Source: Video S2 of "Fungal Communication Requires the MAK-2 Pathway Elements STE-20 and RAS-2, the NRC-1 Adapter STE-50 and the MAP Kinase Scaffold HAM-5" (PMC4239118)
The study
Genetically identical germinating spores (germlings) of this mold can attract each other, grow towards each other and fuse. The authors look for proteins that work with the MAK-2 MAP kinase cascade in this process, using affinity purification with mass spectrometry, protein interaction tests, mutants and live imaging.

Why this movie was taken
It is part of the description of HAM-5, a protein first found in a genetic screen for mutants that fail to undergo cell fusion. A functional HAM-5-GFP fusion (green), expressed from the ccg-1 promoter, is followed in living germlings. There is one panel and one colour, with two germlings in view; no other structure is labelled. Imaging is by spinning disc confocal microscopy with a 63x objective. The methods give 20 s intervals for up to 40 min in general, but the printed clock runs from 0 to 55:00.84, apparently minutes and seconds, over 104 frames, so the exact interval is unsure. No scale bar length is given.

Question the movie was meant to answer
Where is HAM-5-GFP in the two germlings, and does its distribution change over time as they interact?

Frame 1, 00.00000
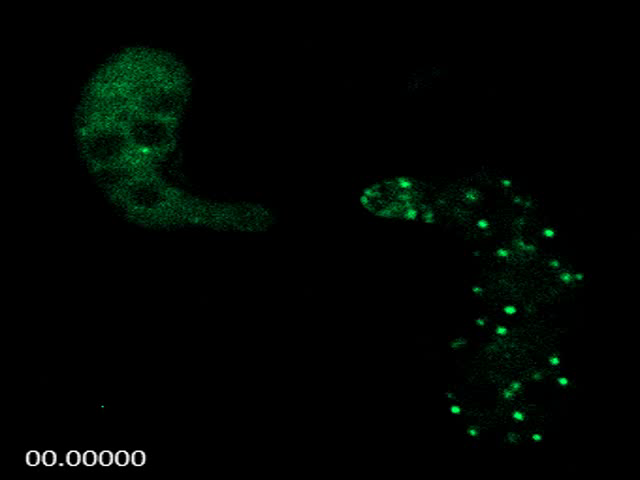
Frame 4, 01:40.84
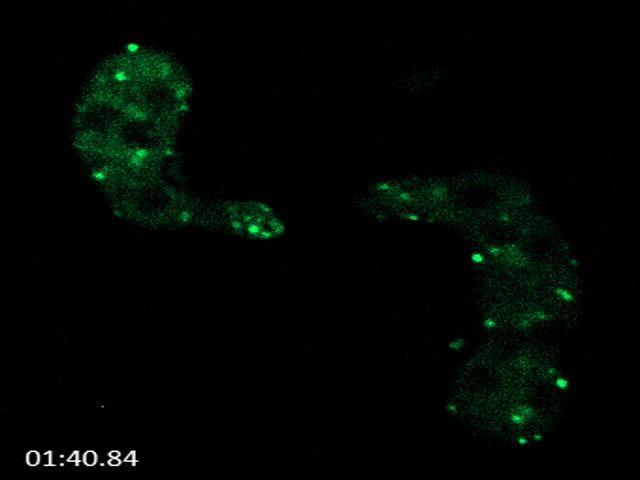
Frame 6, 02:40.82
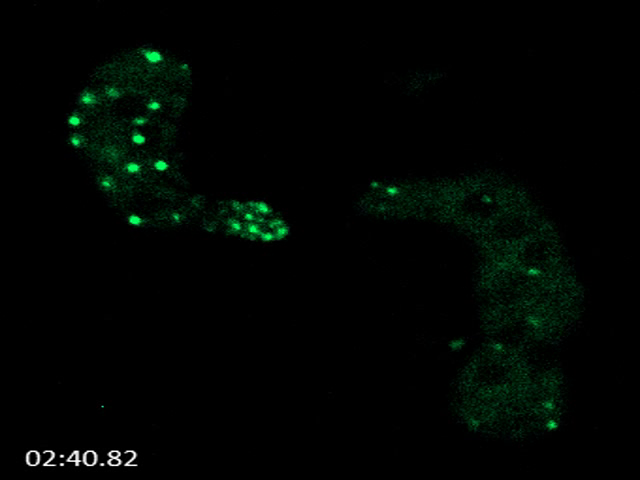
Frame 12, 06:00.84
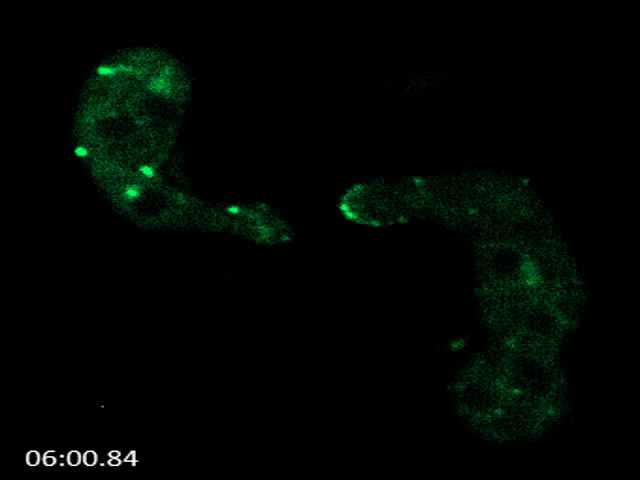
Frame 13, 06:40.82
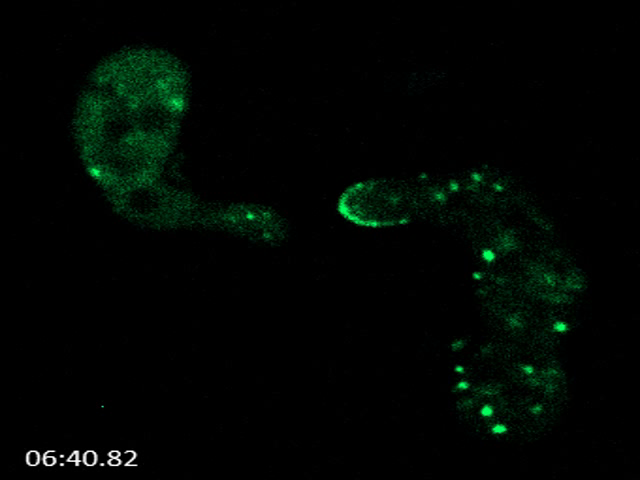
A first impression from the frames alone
HAM-5 assembles and dissolves through the whole cell each cycle, with many small puncta giving way to a few large ones. Seen: in successive phases (left 1:40 to 4:20, 11:20 to 14:00, 22:00 to 23:40, 31:00 to 34:20, 40:40 to 44:00; right 15:40 to 17:20 and 36:00 to 39:00) small puncta become fewer and larger while the cytosol darkens, and later the cytosol recovers. The tip assemblies stay finely beaded. Inference: HAM-5 may form reversible condensate-like bodies that coarsen by merging or ripening, with cortical tethering preventing coarsening at the tip. The oscillator would then act cell-wide rather than only where the partner is sensed. Transport onto a few organelles is an alternative.

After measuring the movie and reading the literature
Signalling scaffold clumps and disperses throughout the cell
In two fusing mold germlings the signalling scaffold HAM-5 gathers from the cytosol into dots throughout the cell and disperses again in 10 of 10 measured cycles, which is already published; in most of these cycles the dots also become fewer and brighter before they vanish, by a mechanism this movie cannot identify.

What could not be tested comes first: merging, ripening, exchange and organelle identity need fast unsaturated stacks, bleaching and a marker. None exist here, so the condensate reading is untested, and the closest-sampled merging candidate spoke against it.

What is seen: two germlings take turns. When one is in its HAM-5 phase, the protein leaves the cytosol and gathers into dots at the tip and throughout the body. This occurs in 10 of 10 cycles in two cells; cytosol and puncta are reciprocal (r = -0.85 and -0.81), and body and tip rise together. Both cells of Video S4 show the same reciprocity (r = -0.75 and -0.77), and S5 shows it by eye.

The shift from many small to few large dots is real in most cycles of this movie. At comparable total intensity, dots are fewer on the fall than on the rise in 9, 10 and 9 of 10 cycles at three thresholds, and brighter in 7, 10 and 10 of 10. Against it, a half-maximum area measure rises in only 6 of 10 cycles, and S4 supports fewer dots in 2, 4 and 5 of 5 cycles and brighter dots in 2, 3 and 5 of 5, so there the result depends on threshold. I therefore claim it for these two germlings, not for HAM-5 in general.

The tip does not enlarge late in 5 of 6 phases, though it enlarges early, and after contact it becomes a solid band. The same matched test was not run there, and tethering is speculation.

Mechanism: much enlargement happens while material still arrives from the cytosol, and bright dots last longest during dissolution. Growth followed by size-dependent dissolution explains this without liquid behaviour. Of two merging candidates, one is compatible (frames 32-33); the other, in S4, lost about half its in-plane signal.

The source paper already reports most of it. The Figure 3A caption, for this pair, describes cell-body puncta and falling diffuse label; puncta stay stable without MAK-2. The nearest other paper opened, PMC4238974, states disassembly from puncta throughout the germling about every 8 min. So the cell-wide oscillator is known. Only the within-cycle coarsening is left, unreported in the passages read; PMC4858782 was closed and Figure S4 was not seen as an image.

Verdict: observation confirmed with limits, core published, a modest unexplained detail remains.

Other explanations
Given a real shift:
1. Seeding, growth, then size-dependent dissolution, without ripening or merging (about 45%). For: enlargement while total rises and cytosol falls; brightest puncta last longest. Against: number can already fall while total still rises (9/10 cycles), though small puncta falling below threshold would do the same.
2. Condensate ripening or merging (about 30%). For: a touching pair (frame 32, 354 px, 48.4k) becomes one compact punctum (frame 33, 278 px, 42.7k, saturated pixels 72 -> 92). Against: 40 s gap, no tracking; in S4 a touching pair (30.7k, frame 130) became one round spot of 16.3k with fewer saturated pixels (frame 132). Count: 1 compatible, 1 against, of 2 examined.
3. Loading onto existing organelles that cluster (about 25%). For: puncta are motile and some associate with nuclear envelopes; no organelle marker. Against: puncta almost vanish between cycles, but unlabelled organelles would look the same.
The shift not real: focus, clipping or threshold effect (about 25%). For: threshold dependence in S4, area trend only 6/10. Against: matched-total test in the main movie. For the cell-wide cycle this rival is under 3%.
Overexpression from the ccg-1 promoter could affect punctum size; the companion paper also used native and tef-1 promoters, but sizes were not compared.

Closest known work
PMC4238974 (Jonkers 2014; opened in passages) is nearest: HAM-5/MAK-2 assembles in puncta at the tip and in the cytoplasm, then disassembles 'not just at the CAT tip, but from puncta observed throughout the germling', about every 8 min. Same protein, same cell-wide cycle. Left as new: only the within-cycle shift to fewer, brighter puncta and its numbers. PMC4239118 (source, opened): as above. PMC6455062 (review, opened in passages): assembly and disassembly at tips, then diffuse. PMC13075794 (2026, opened in passages): phosphorylation of HAM-5 ends the receiving phase; no HAM-5 condensate passage returned. PMC4858782 (HAM-14, 2016) could not be opened, so the gap remains. Searches for condensates in fungal fusion gave no direct match.

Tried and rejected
Fixed-threshold counting and half-maximum area were not used as primary measures because bright cytosol creates false small spots or inflated areas; the area trend was nevertheless mixed (6/10 up, 4/10 down) and is reported. Number peak versus intensity peak is selection-biased, so matched-total rise versus fall was used. Merging: 2 events examined, 1 compatible and 1 against. The matched-total test was not run on the tips. S4 near-identical consecutive frames were removed (167 files, 105 unique). S3 HAM-5-mCherry was rejected for vacuolar signal. A check gave no output and is not used.

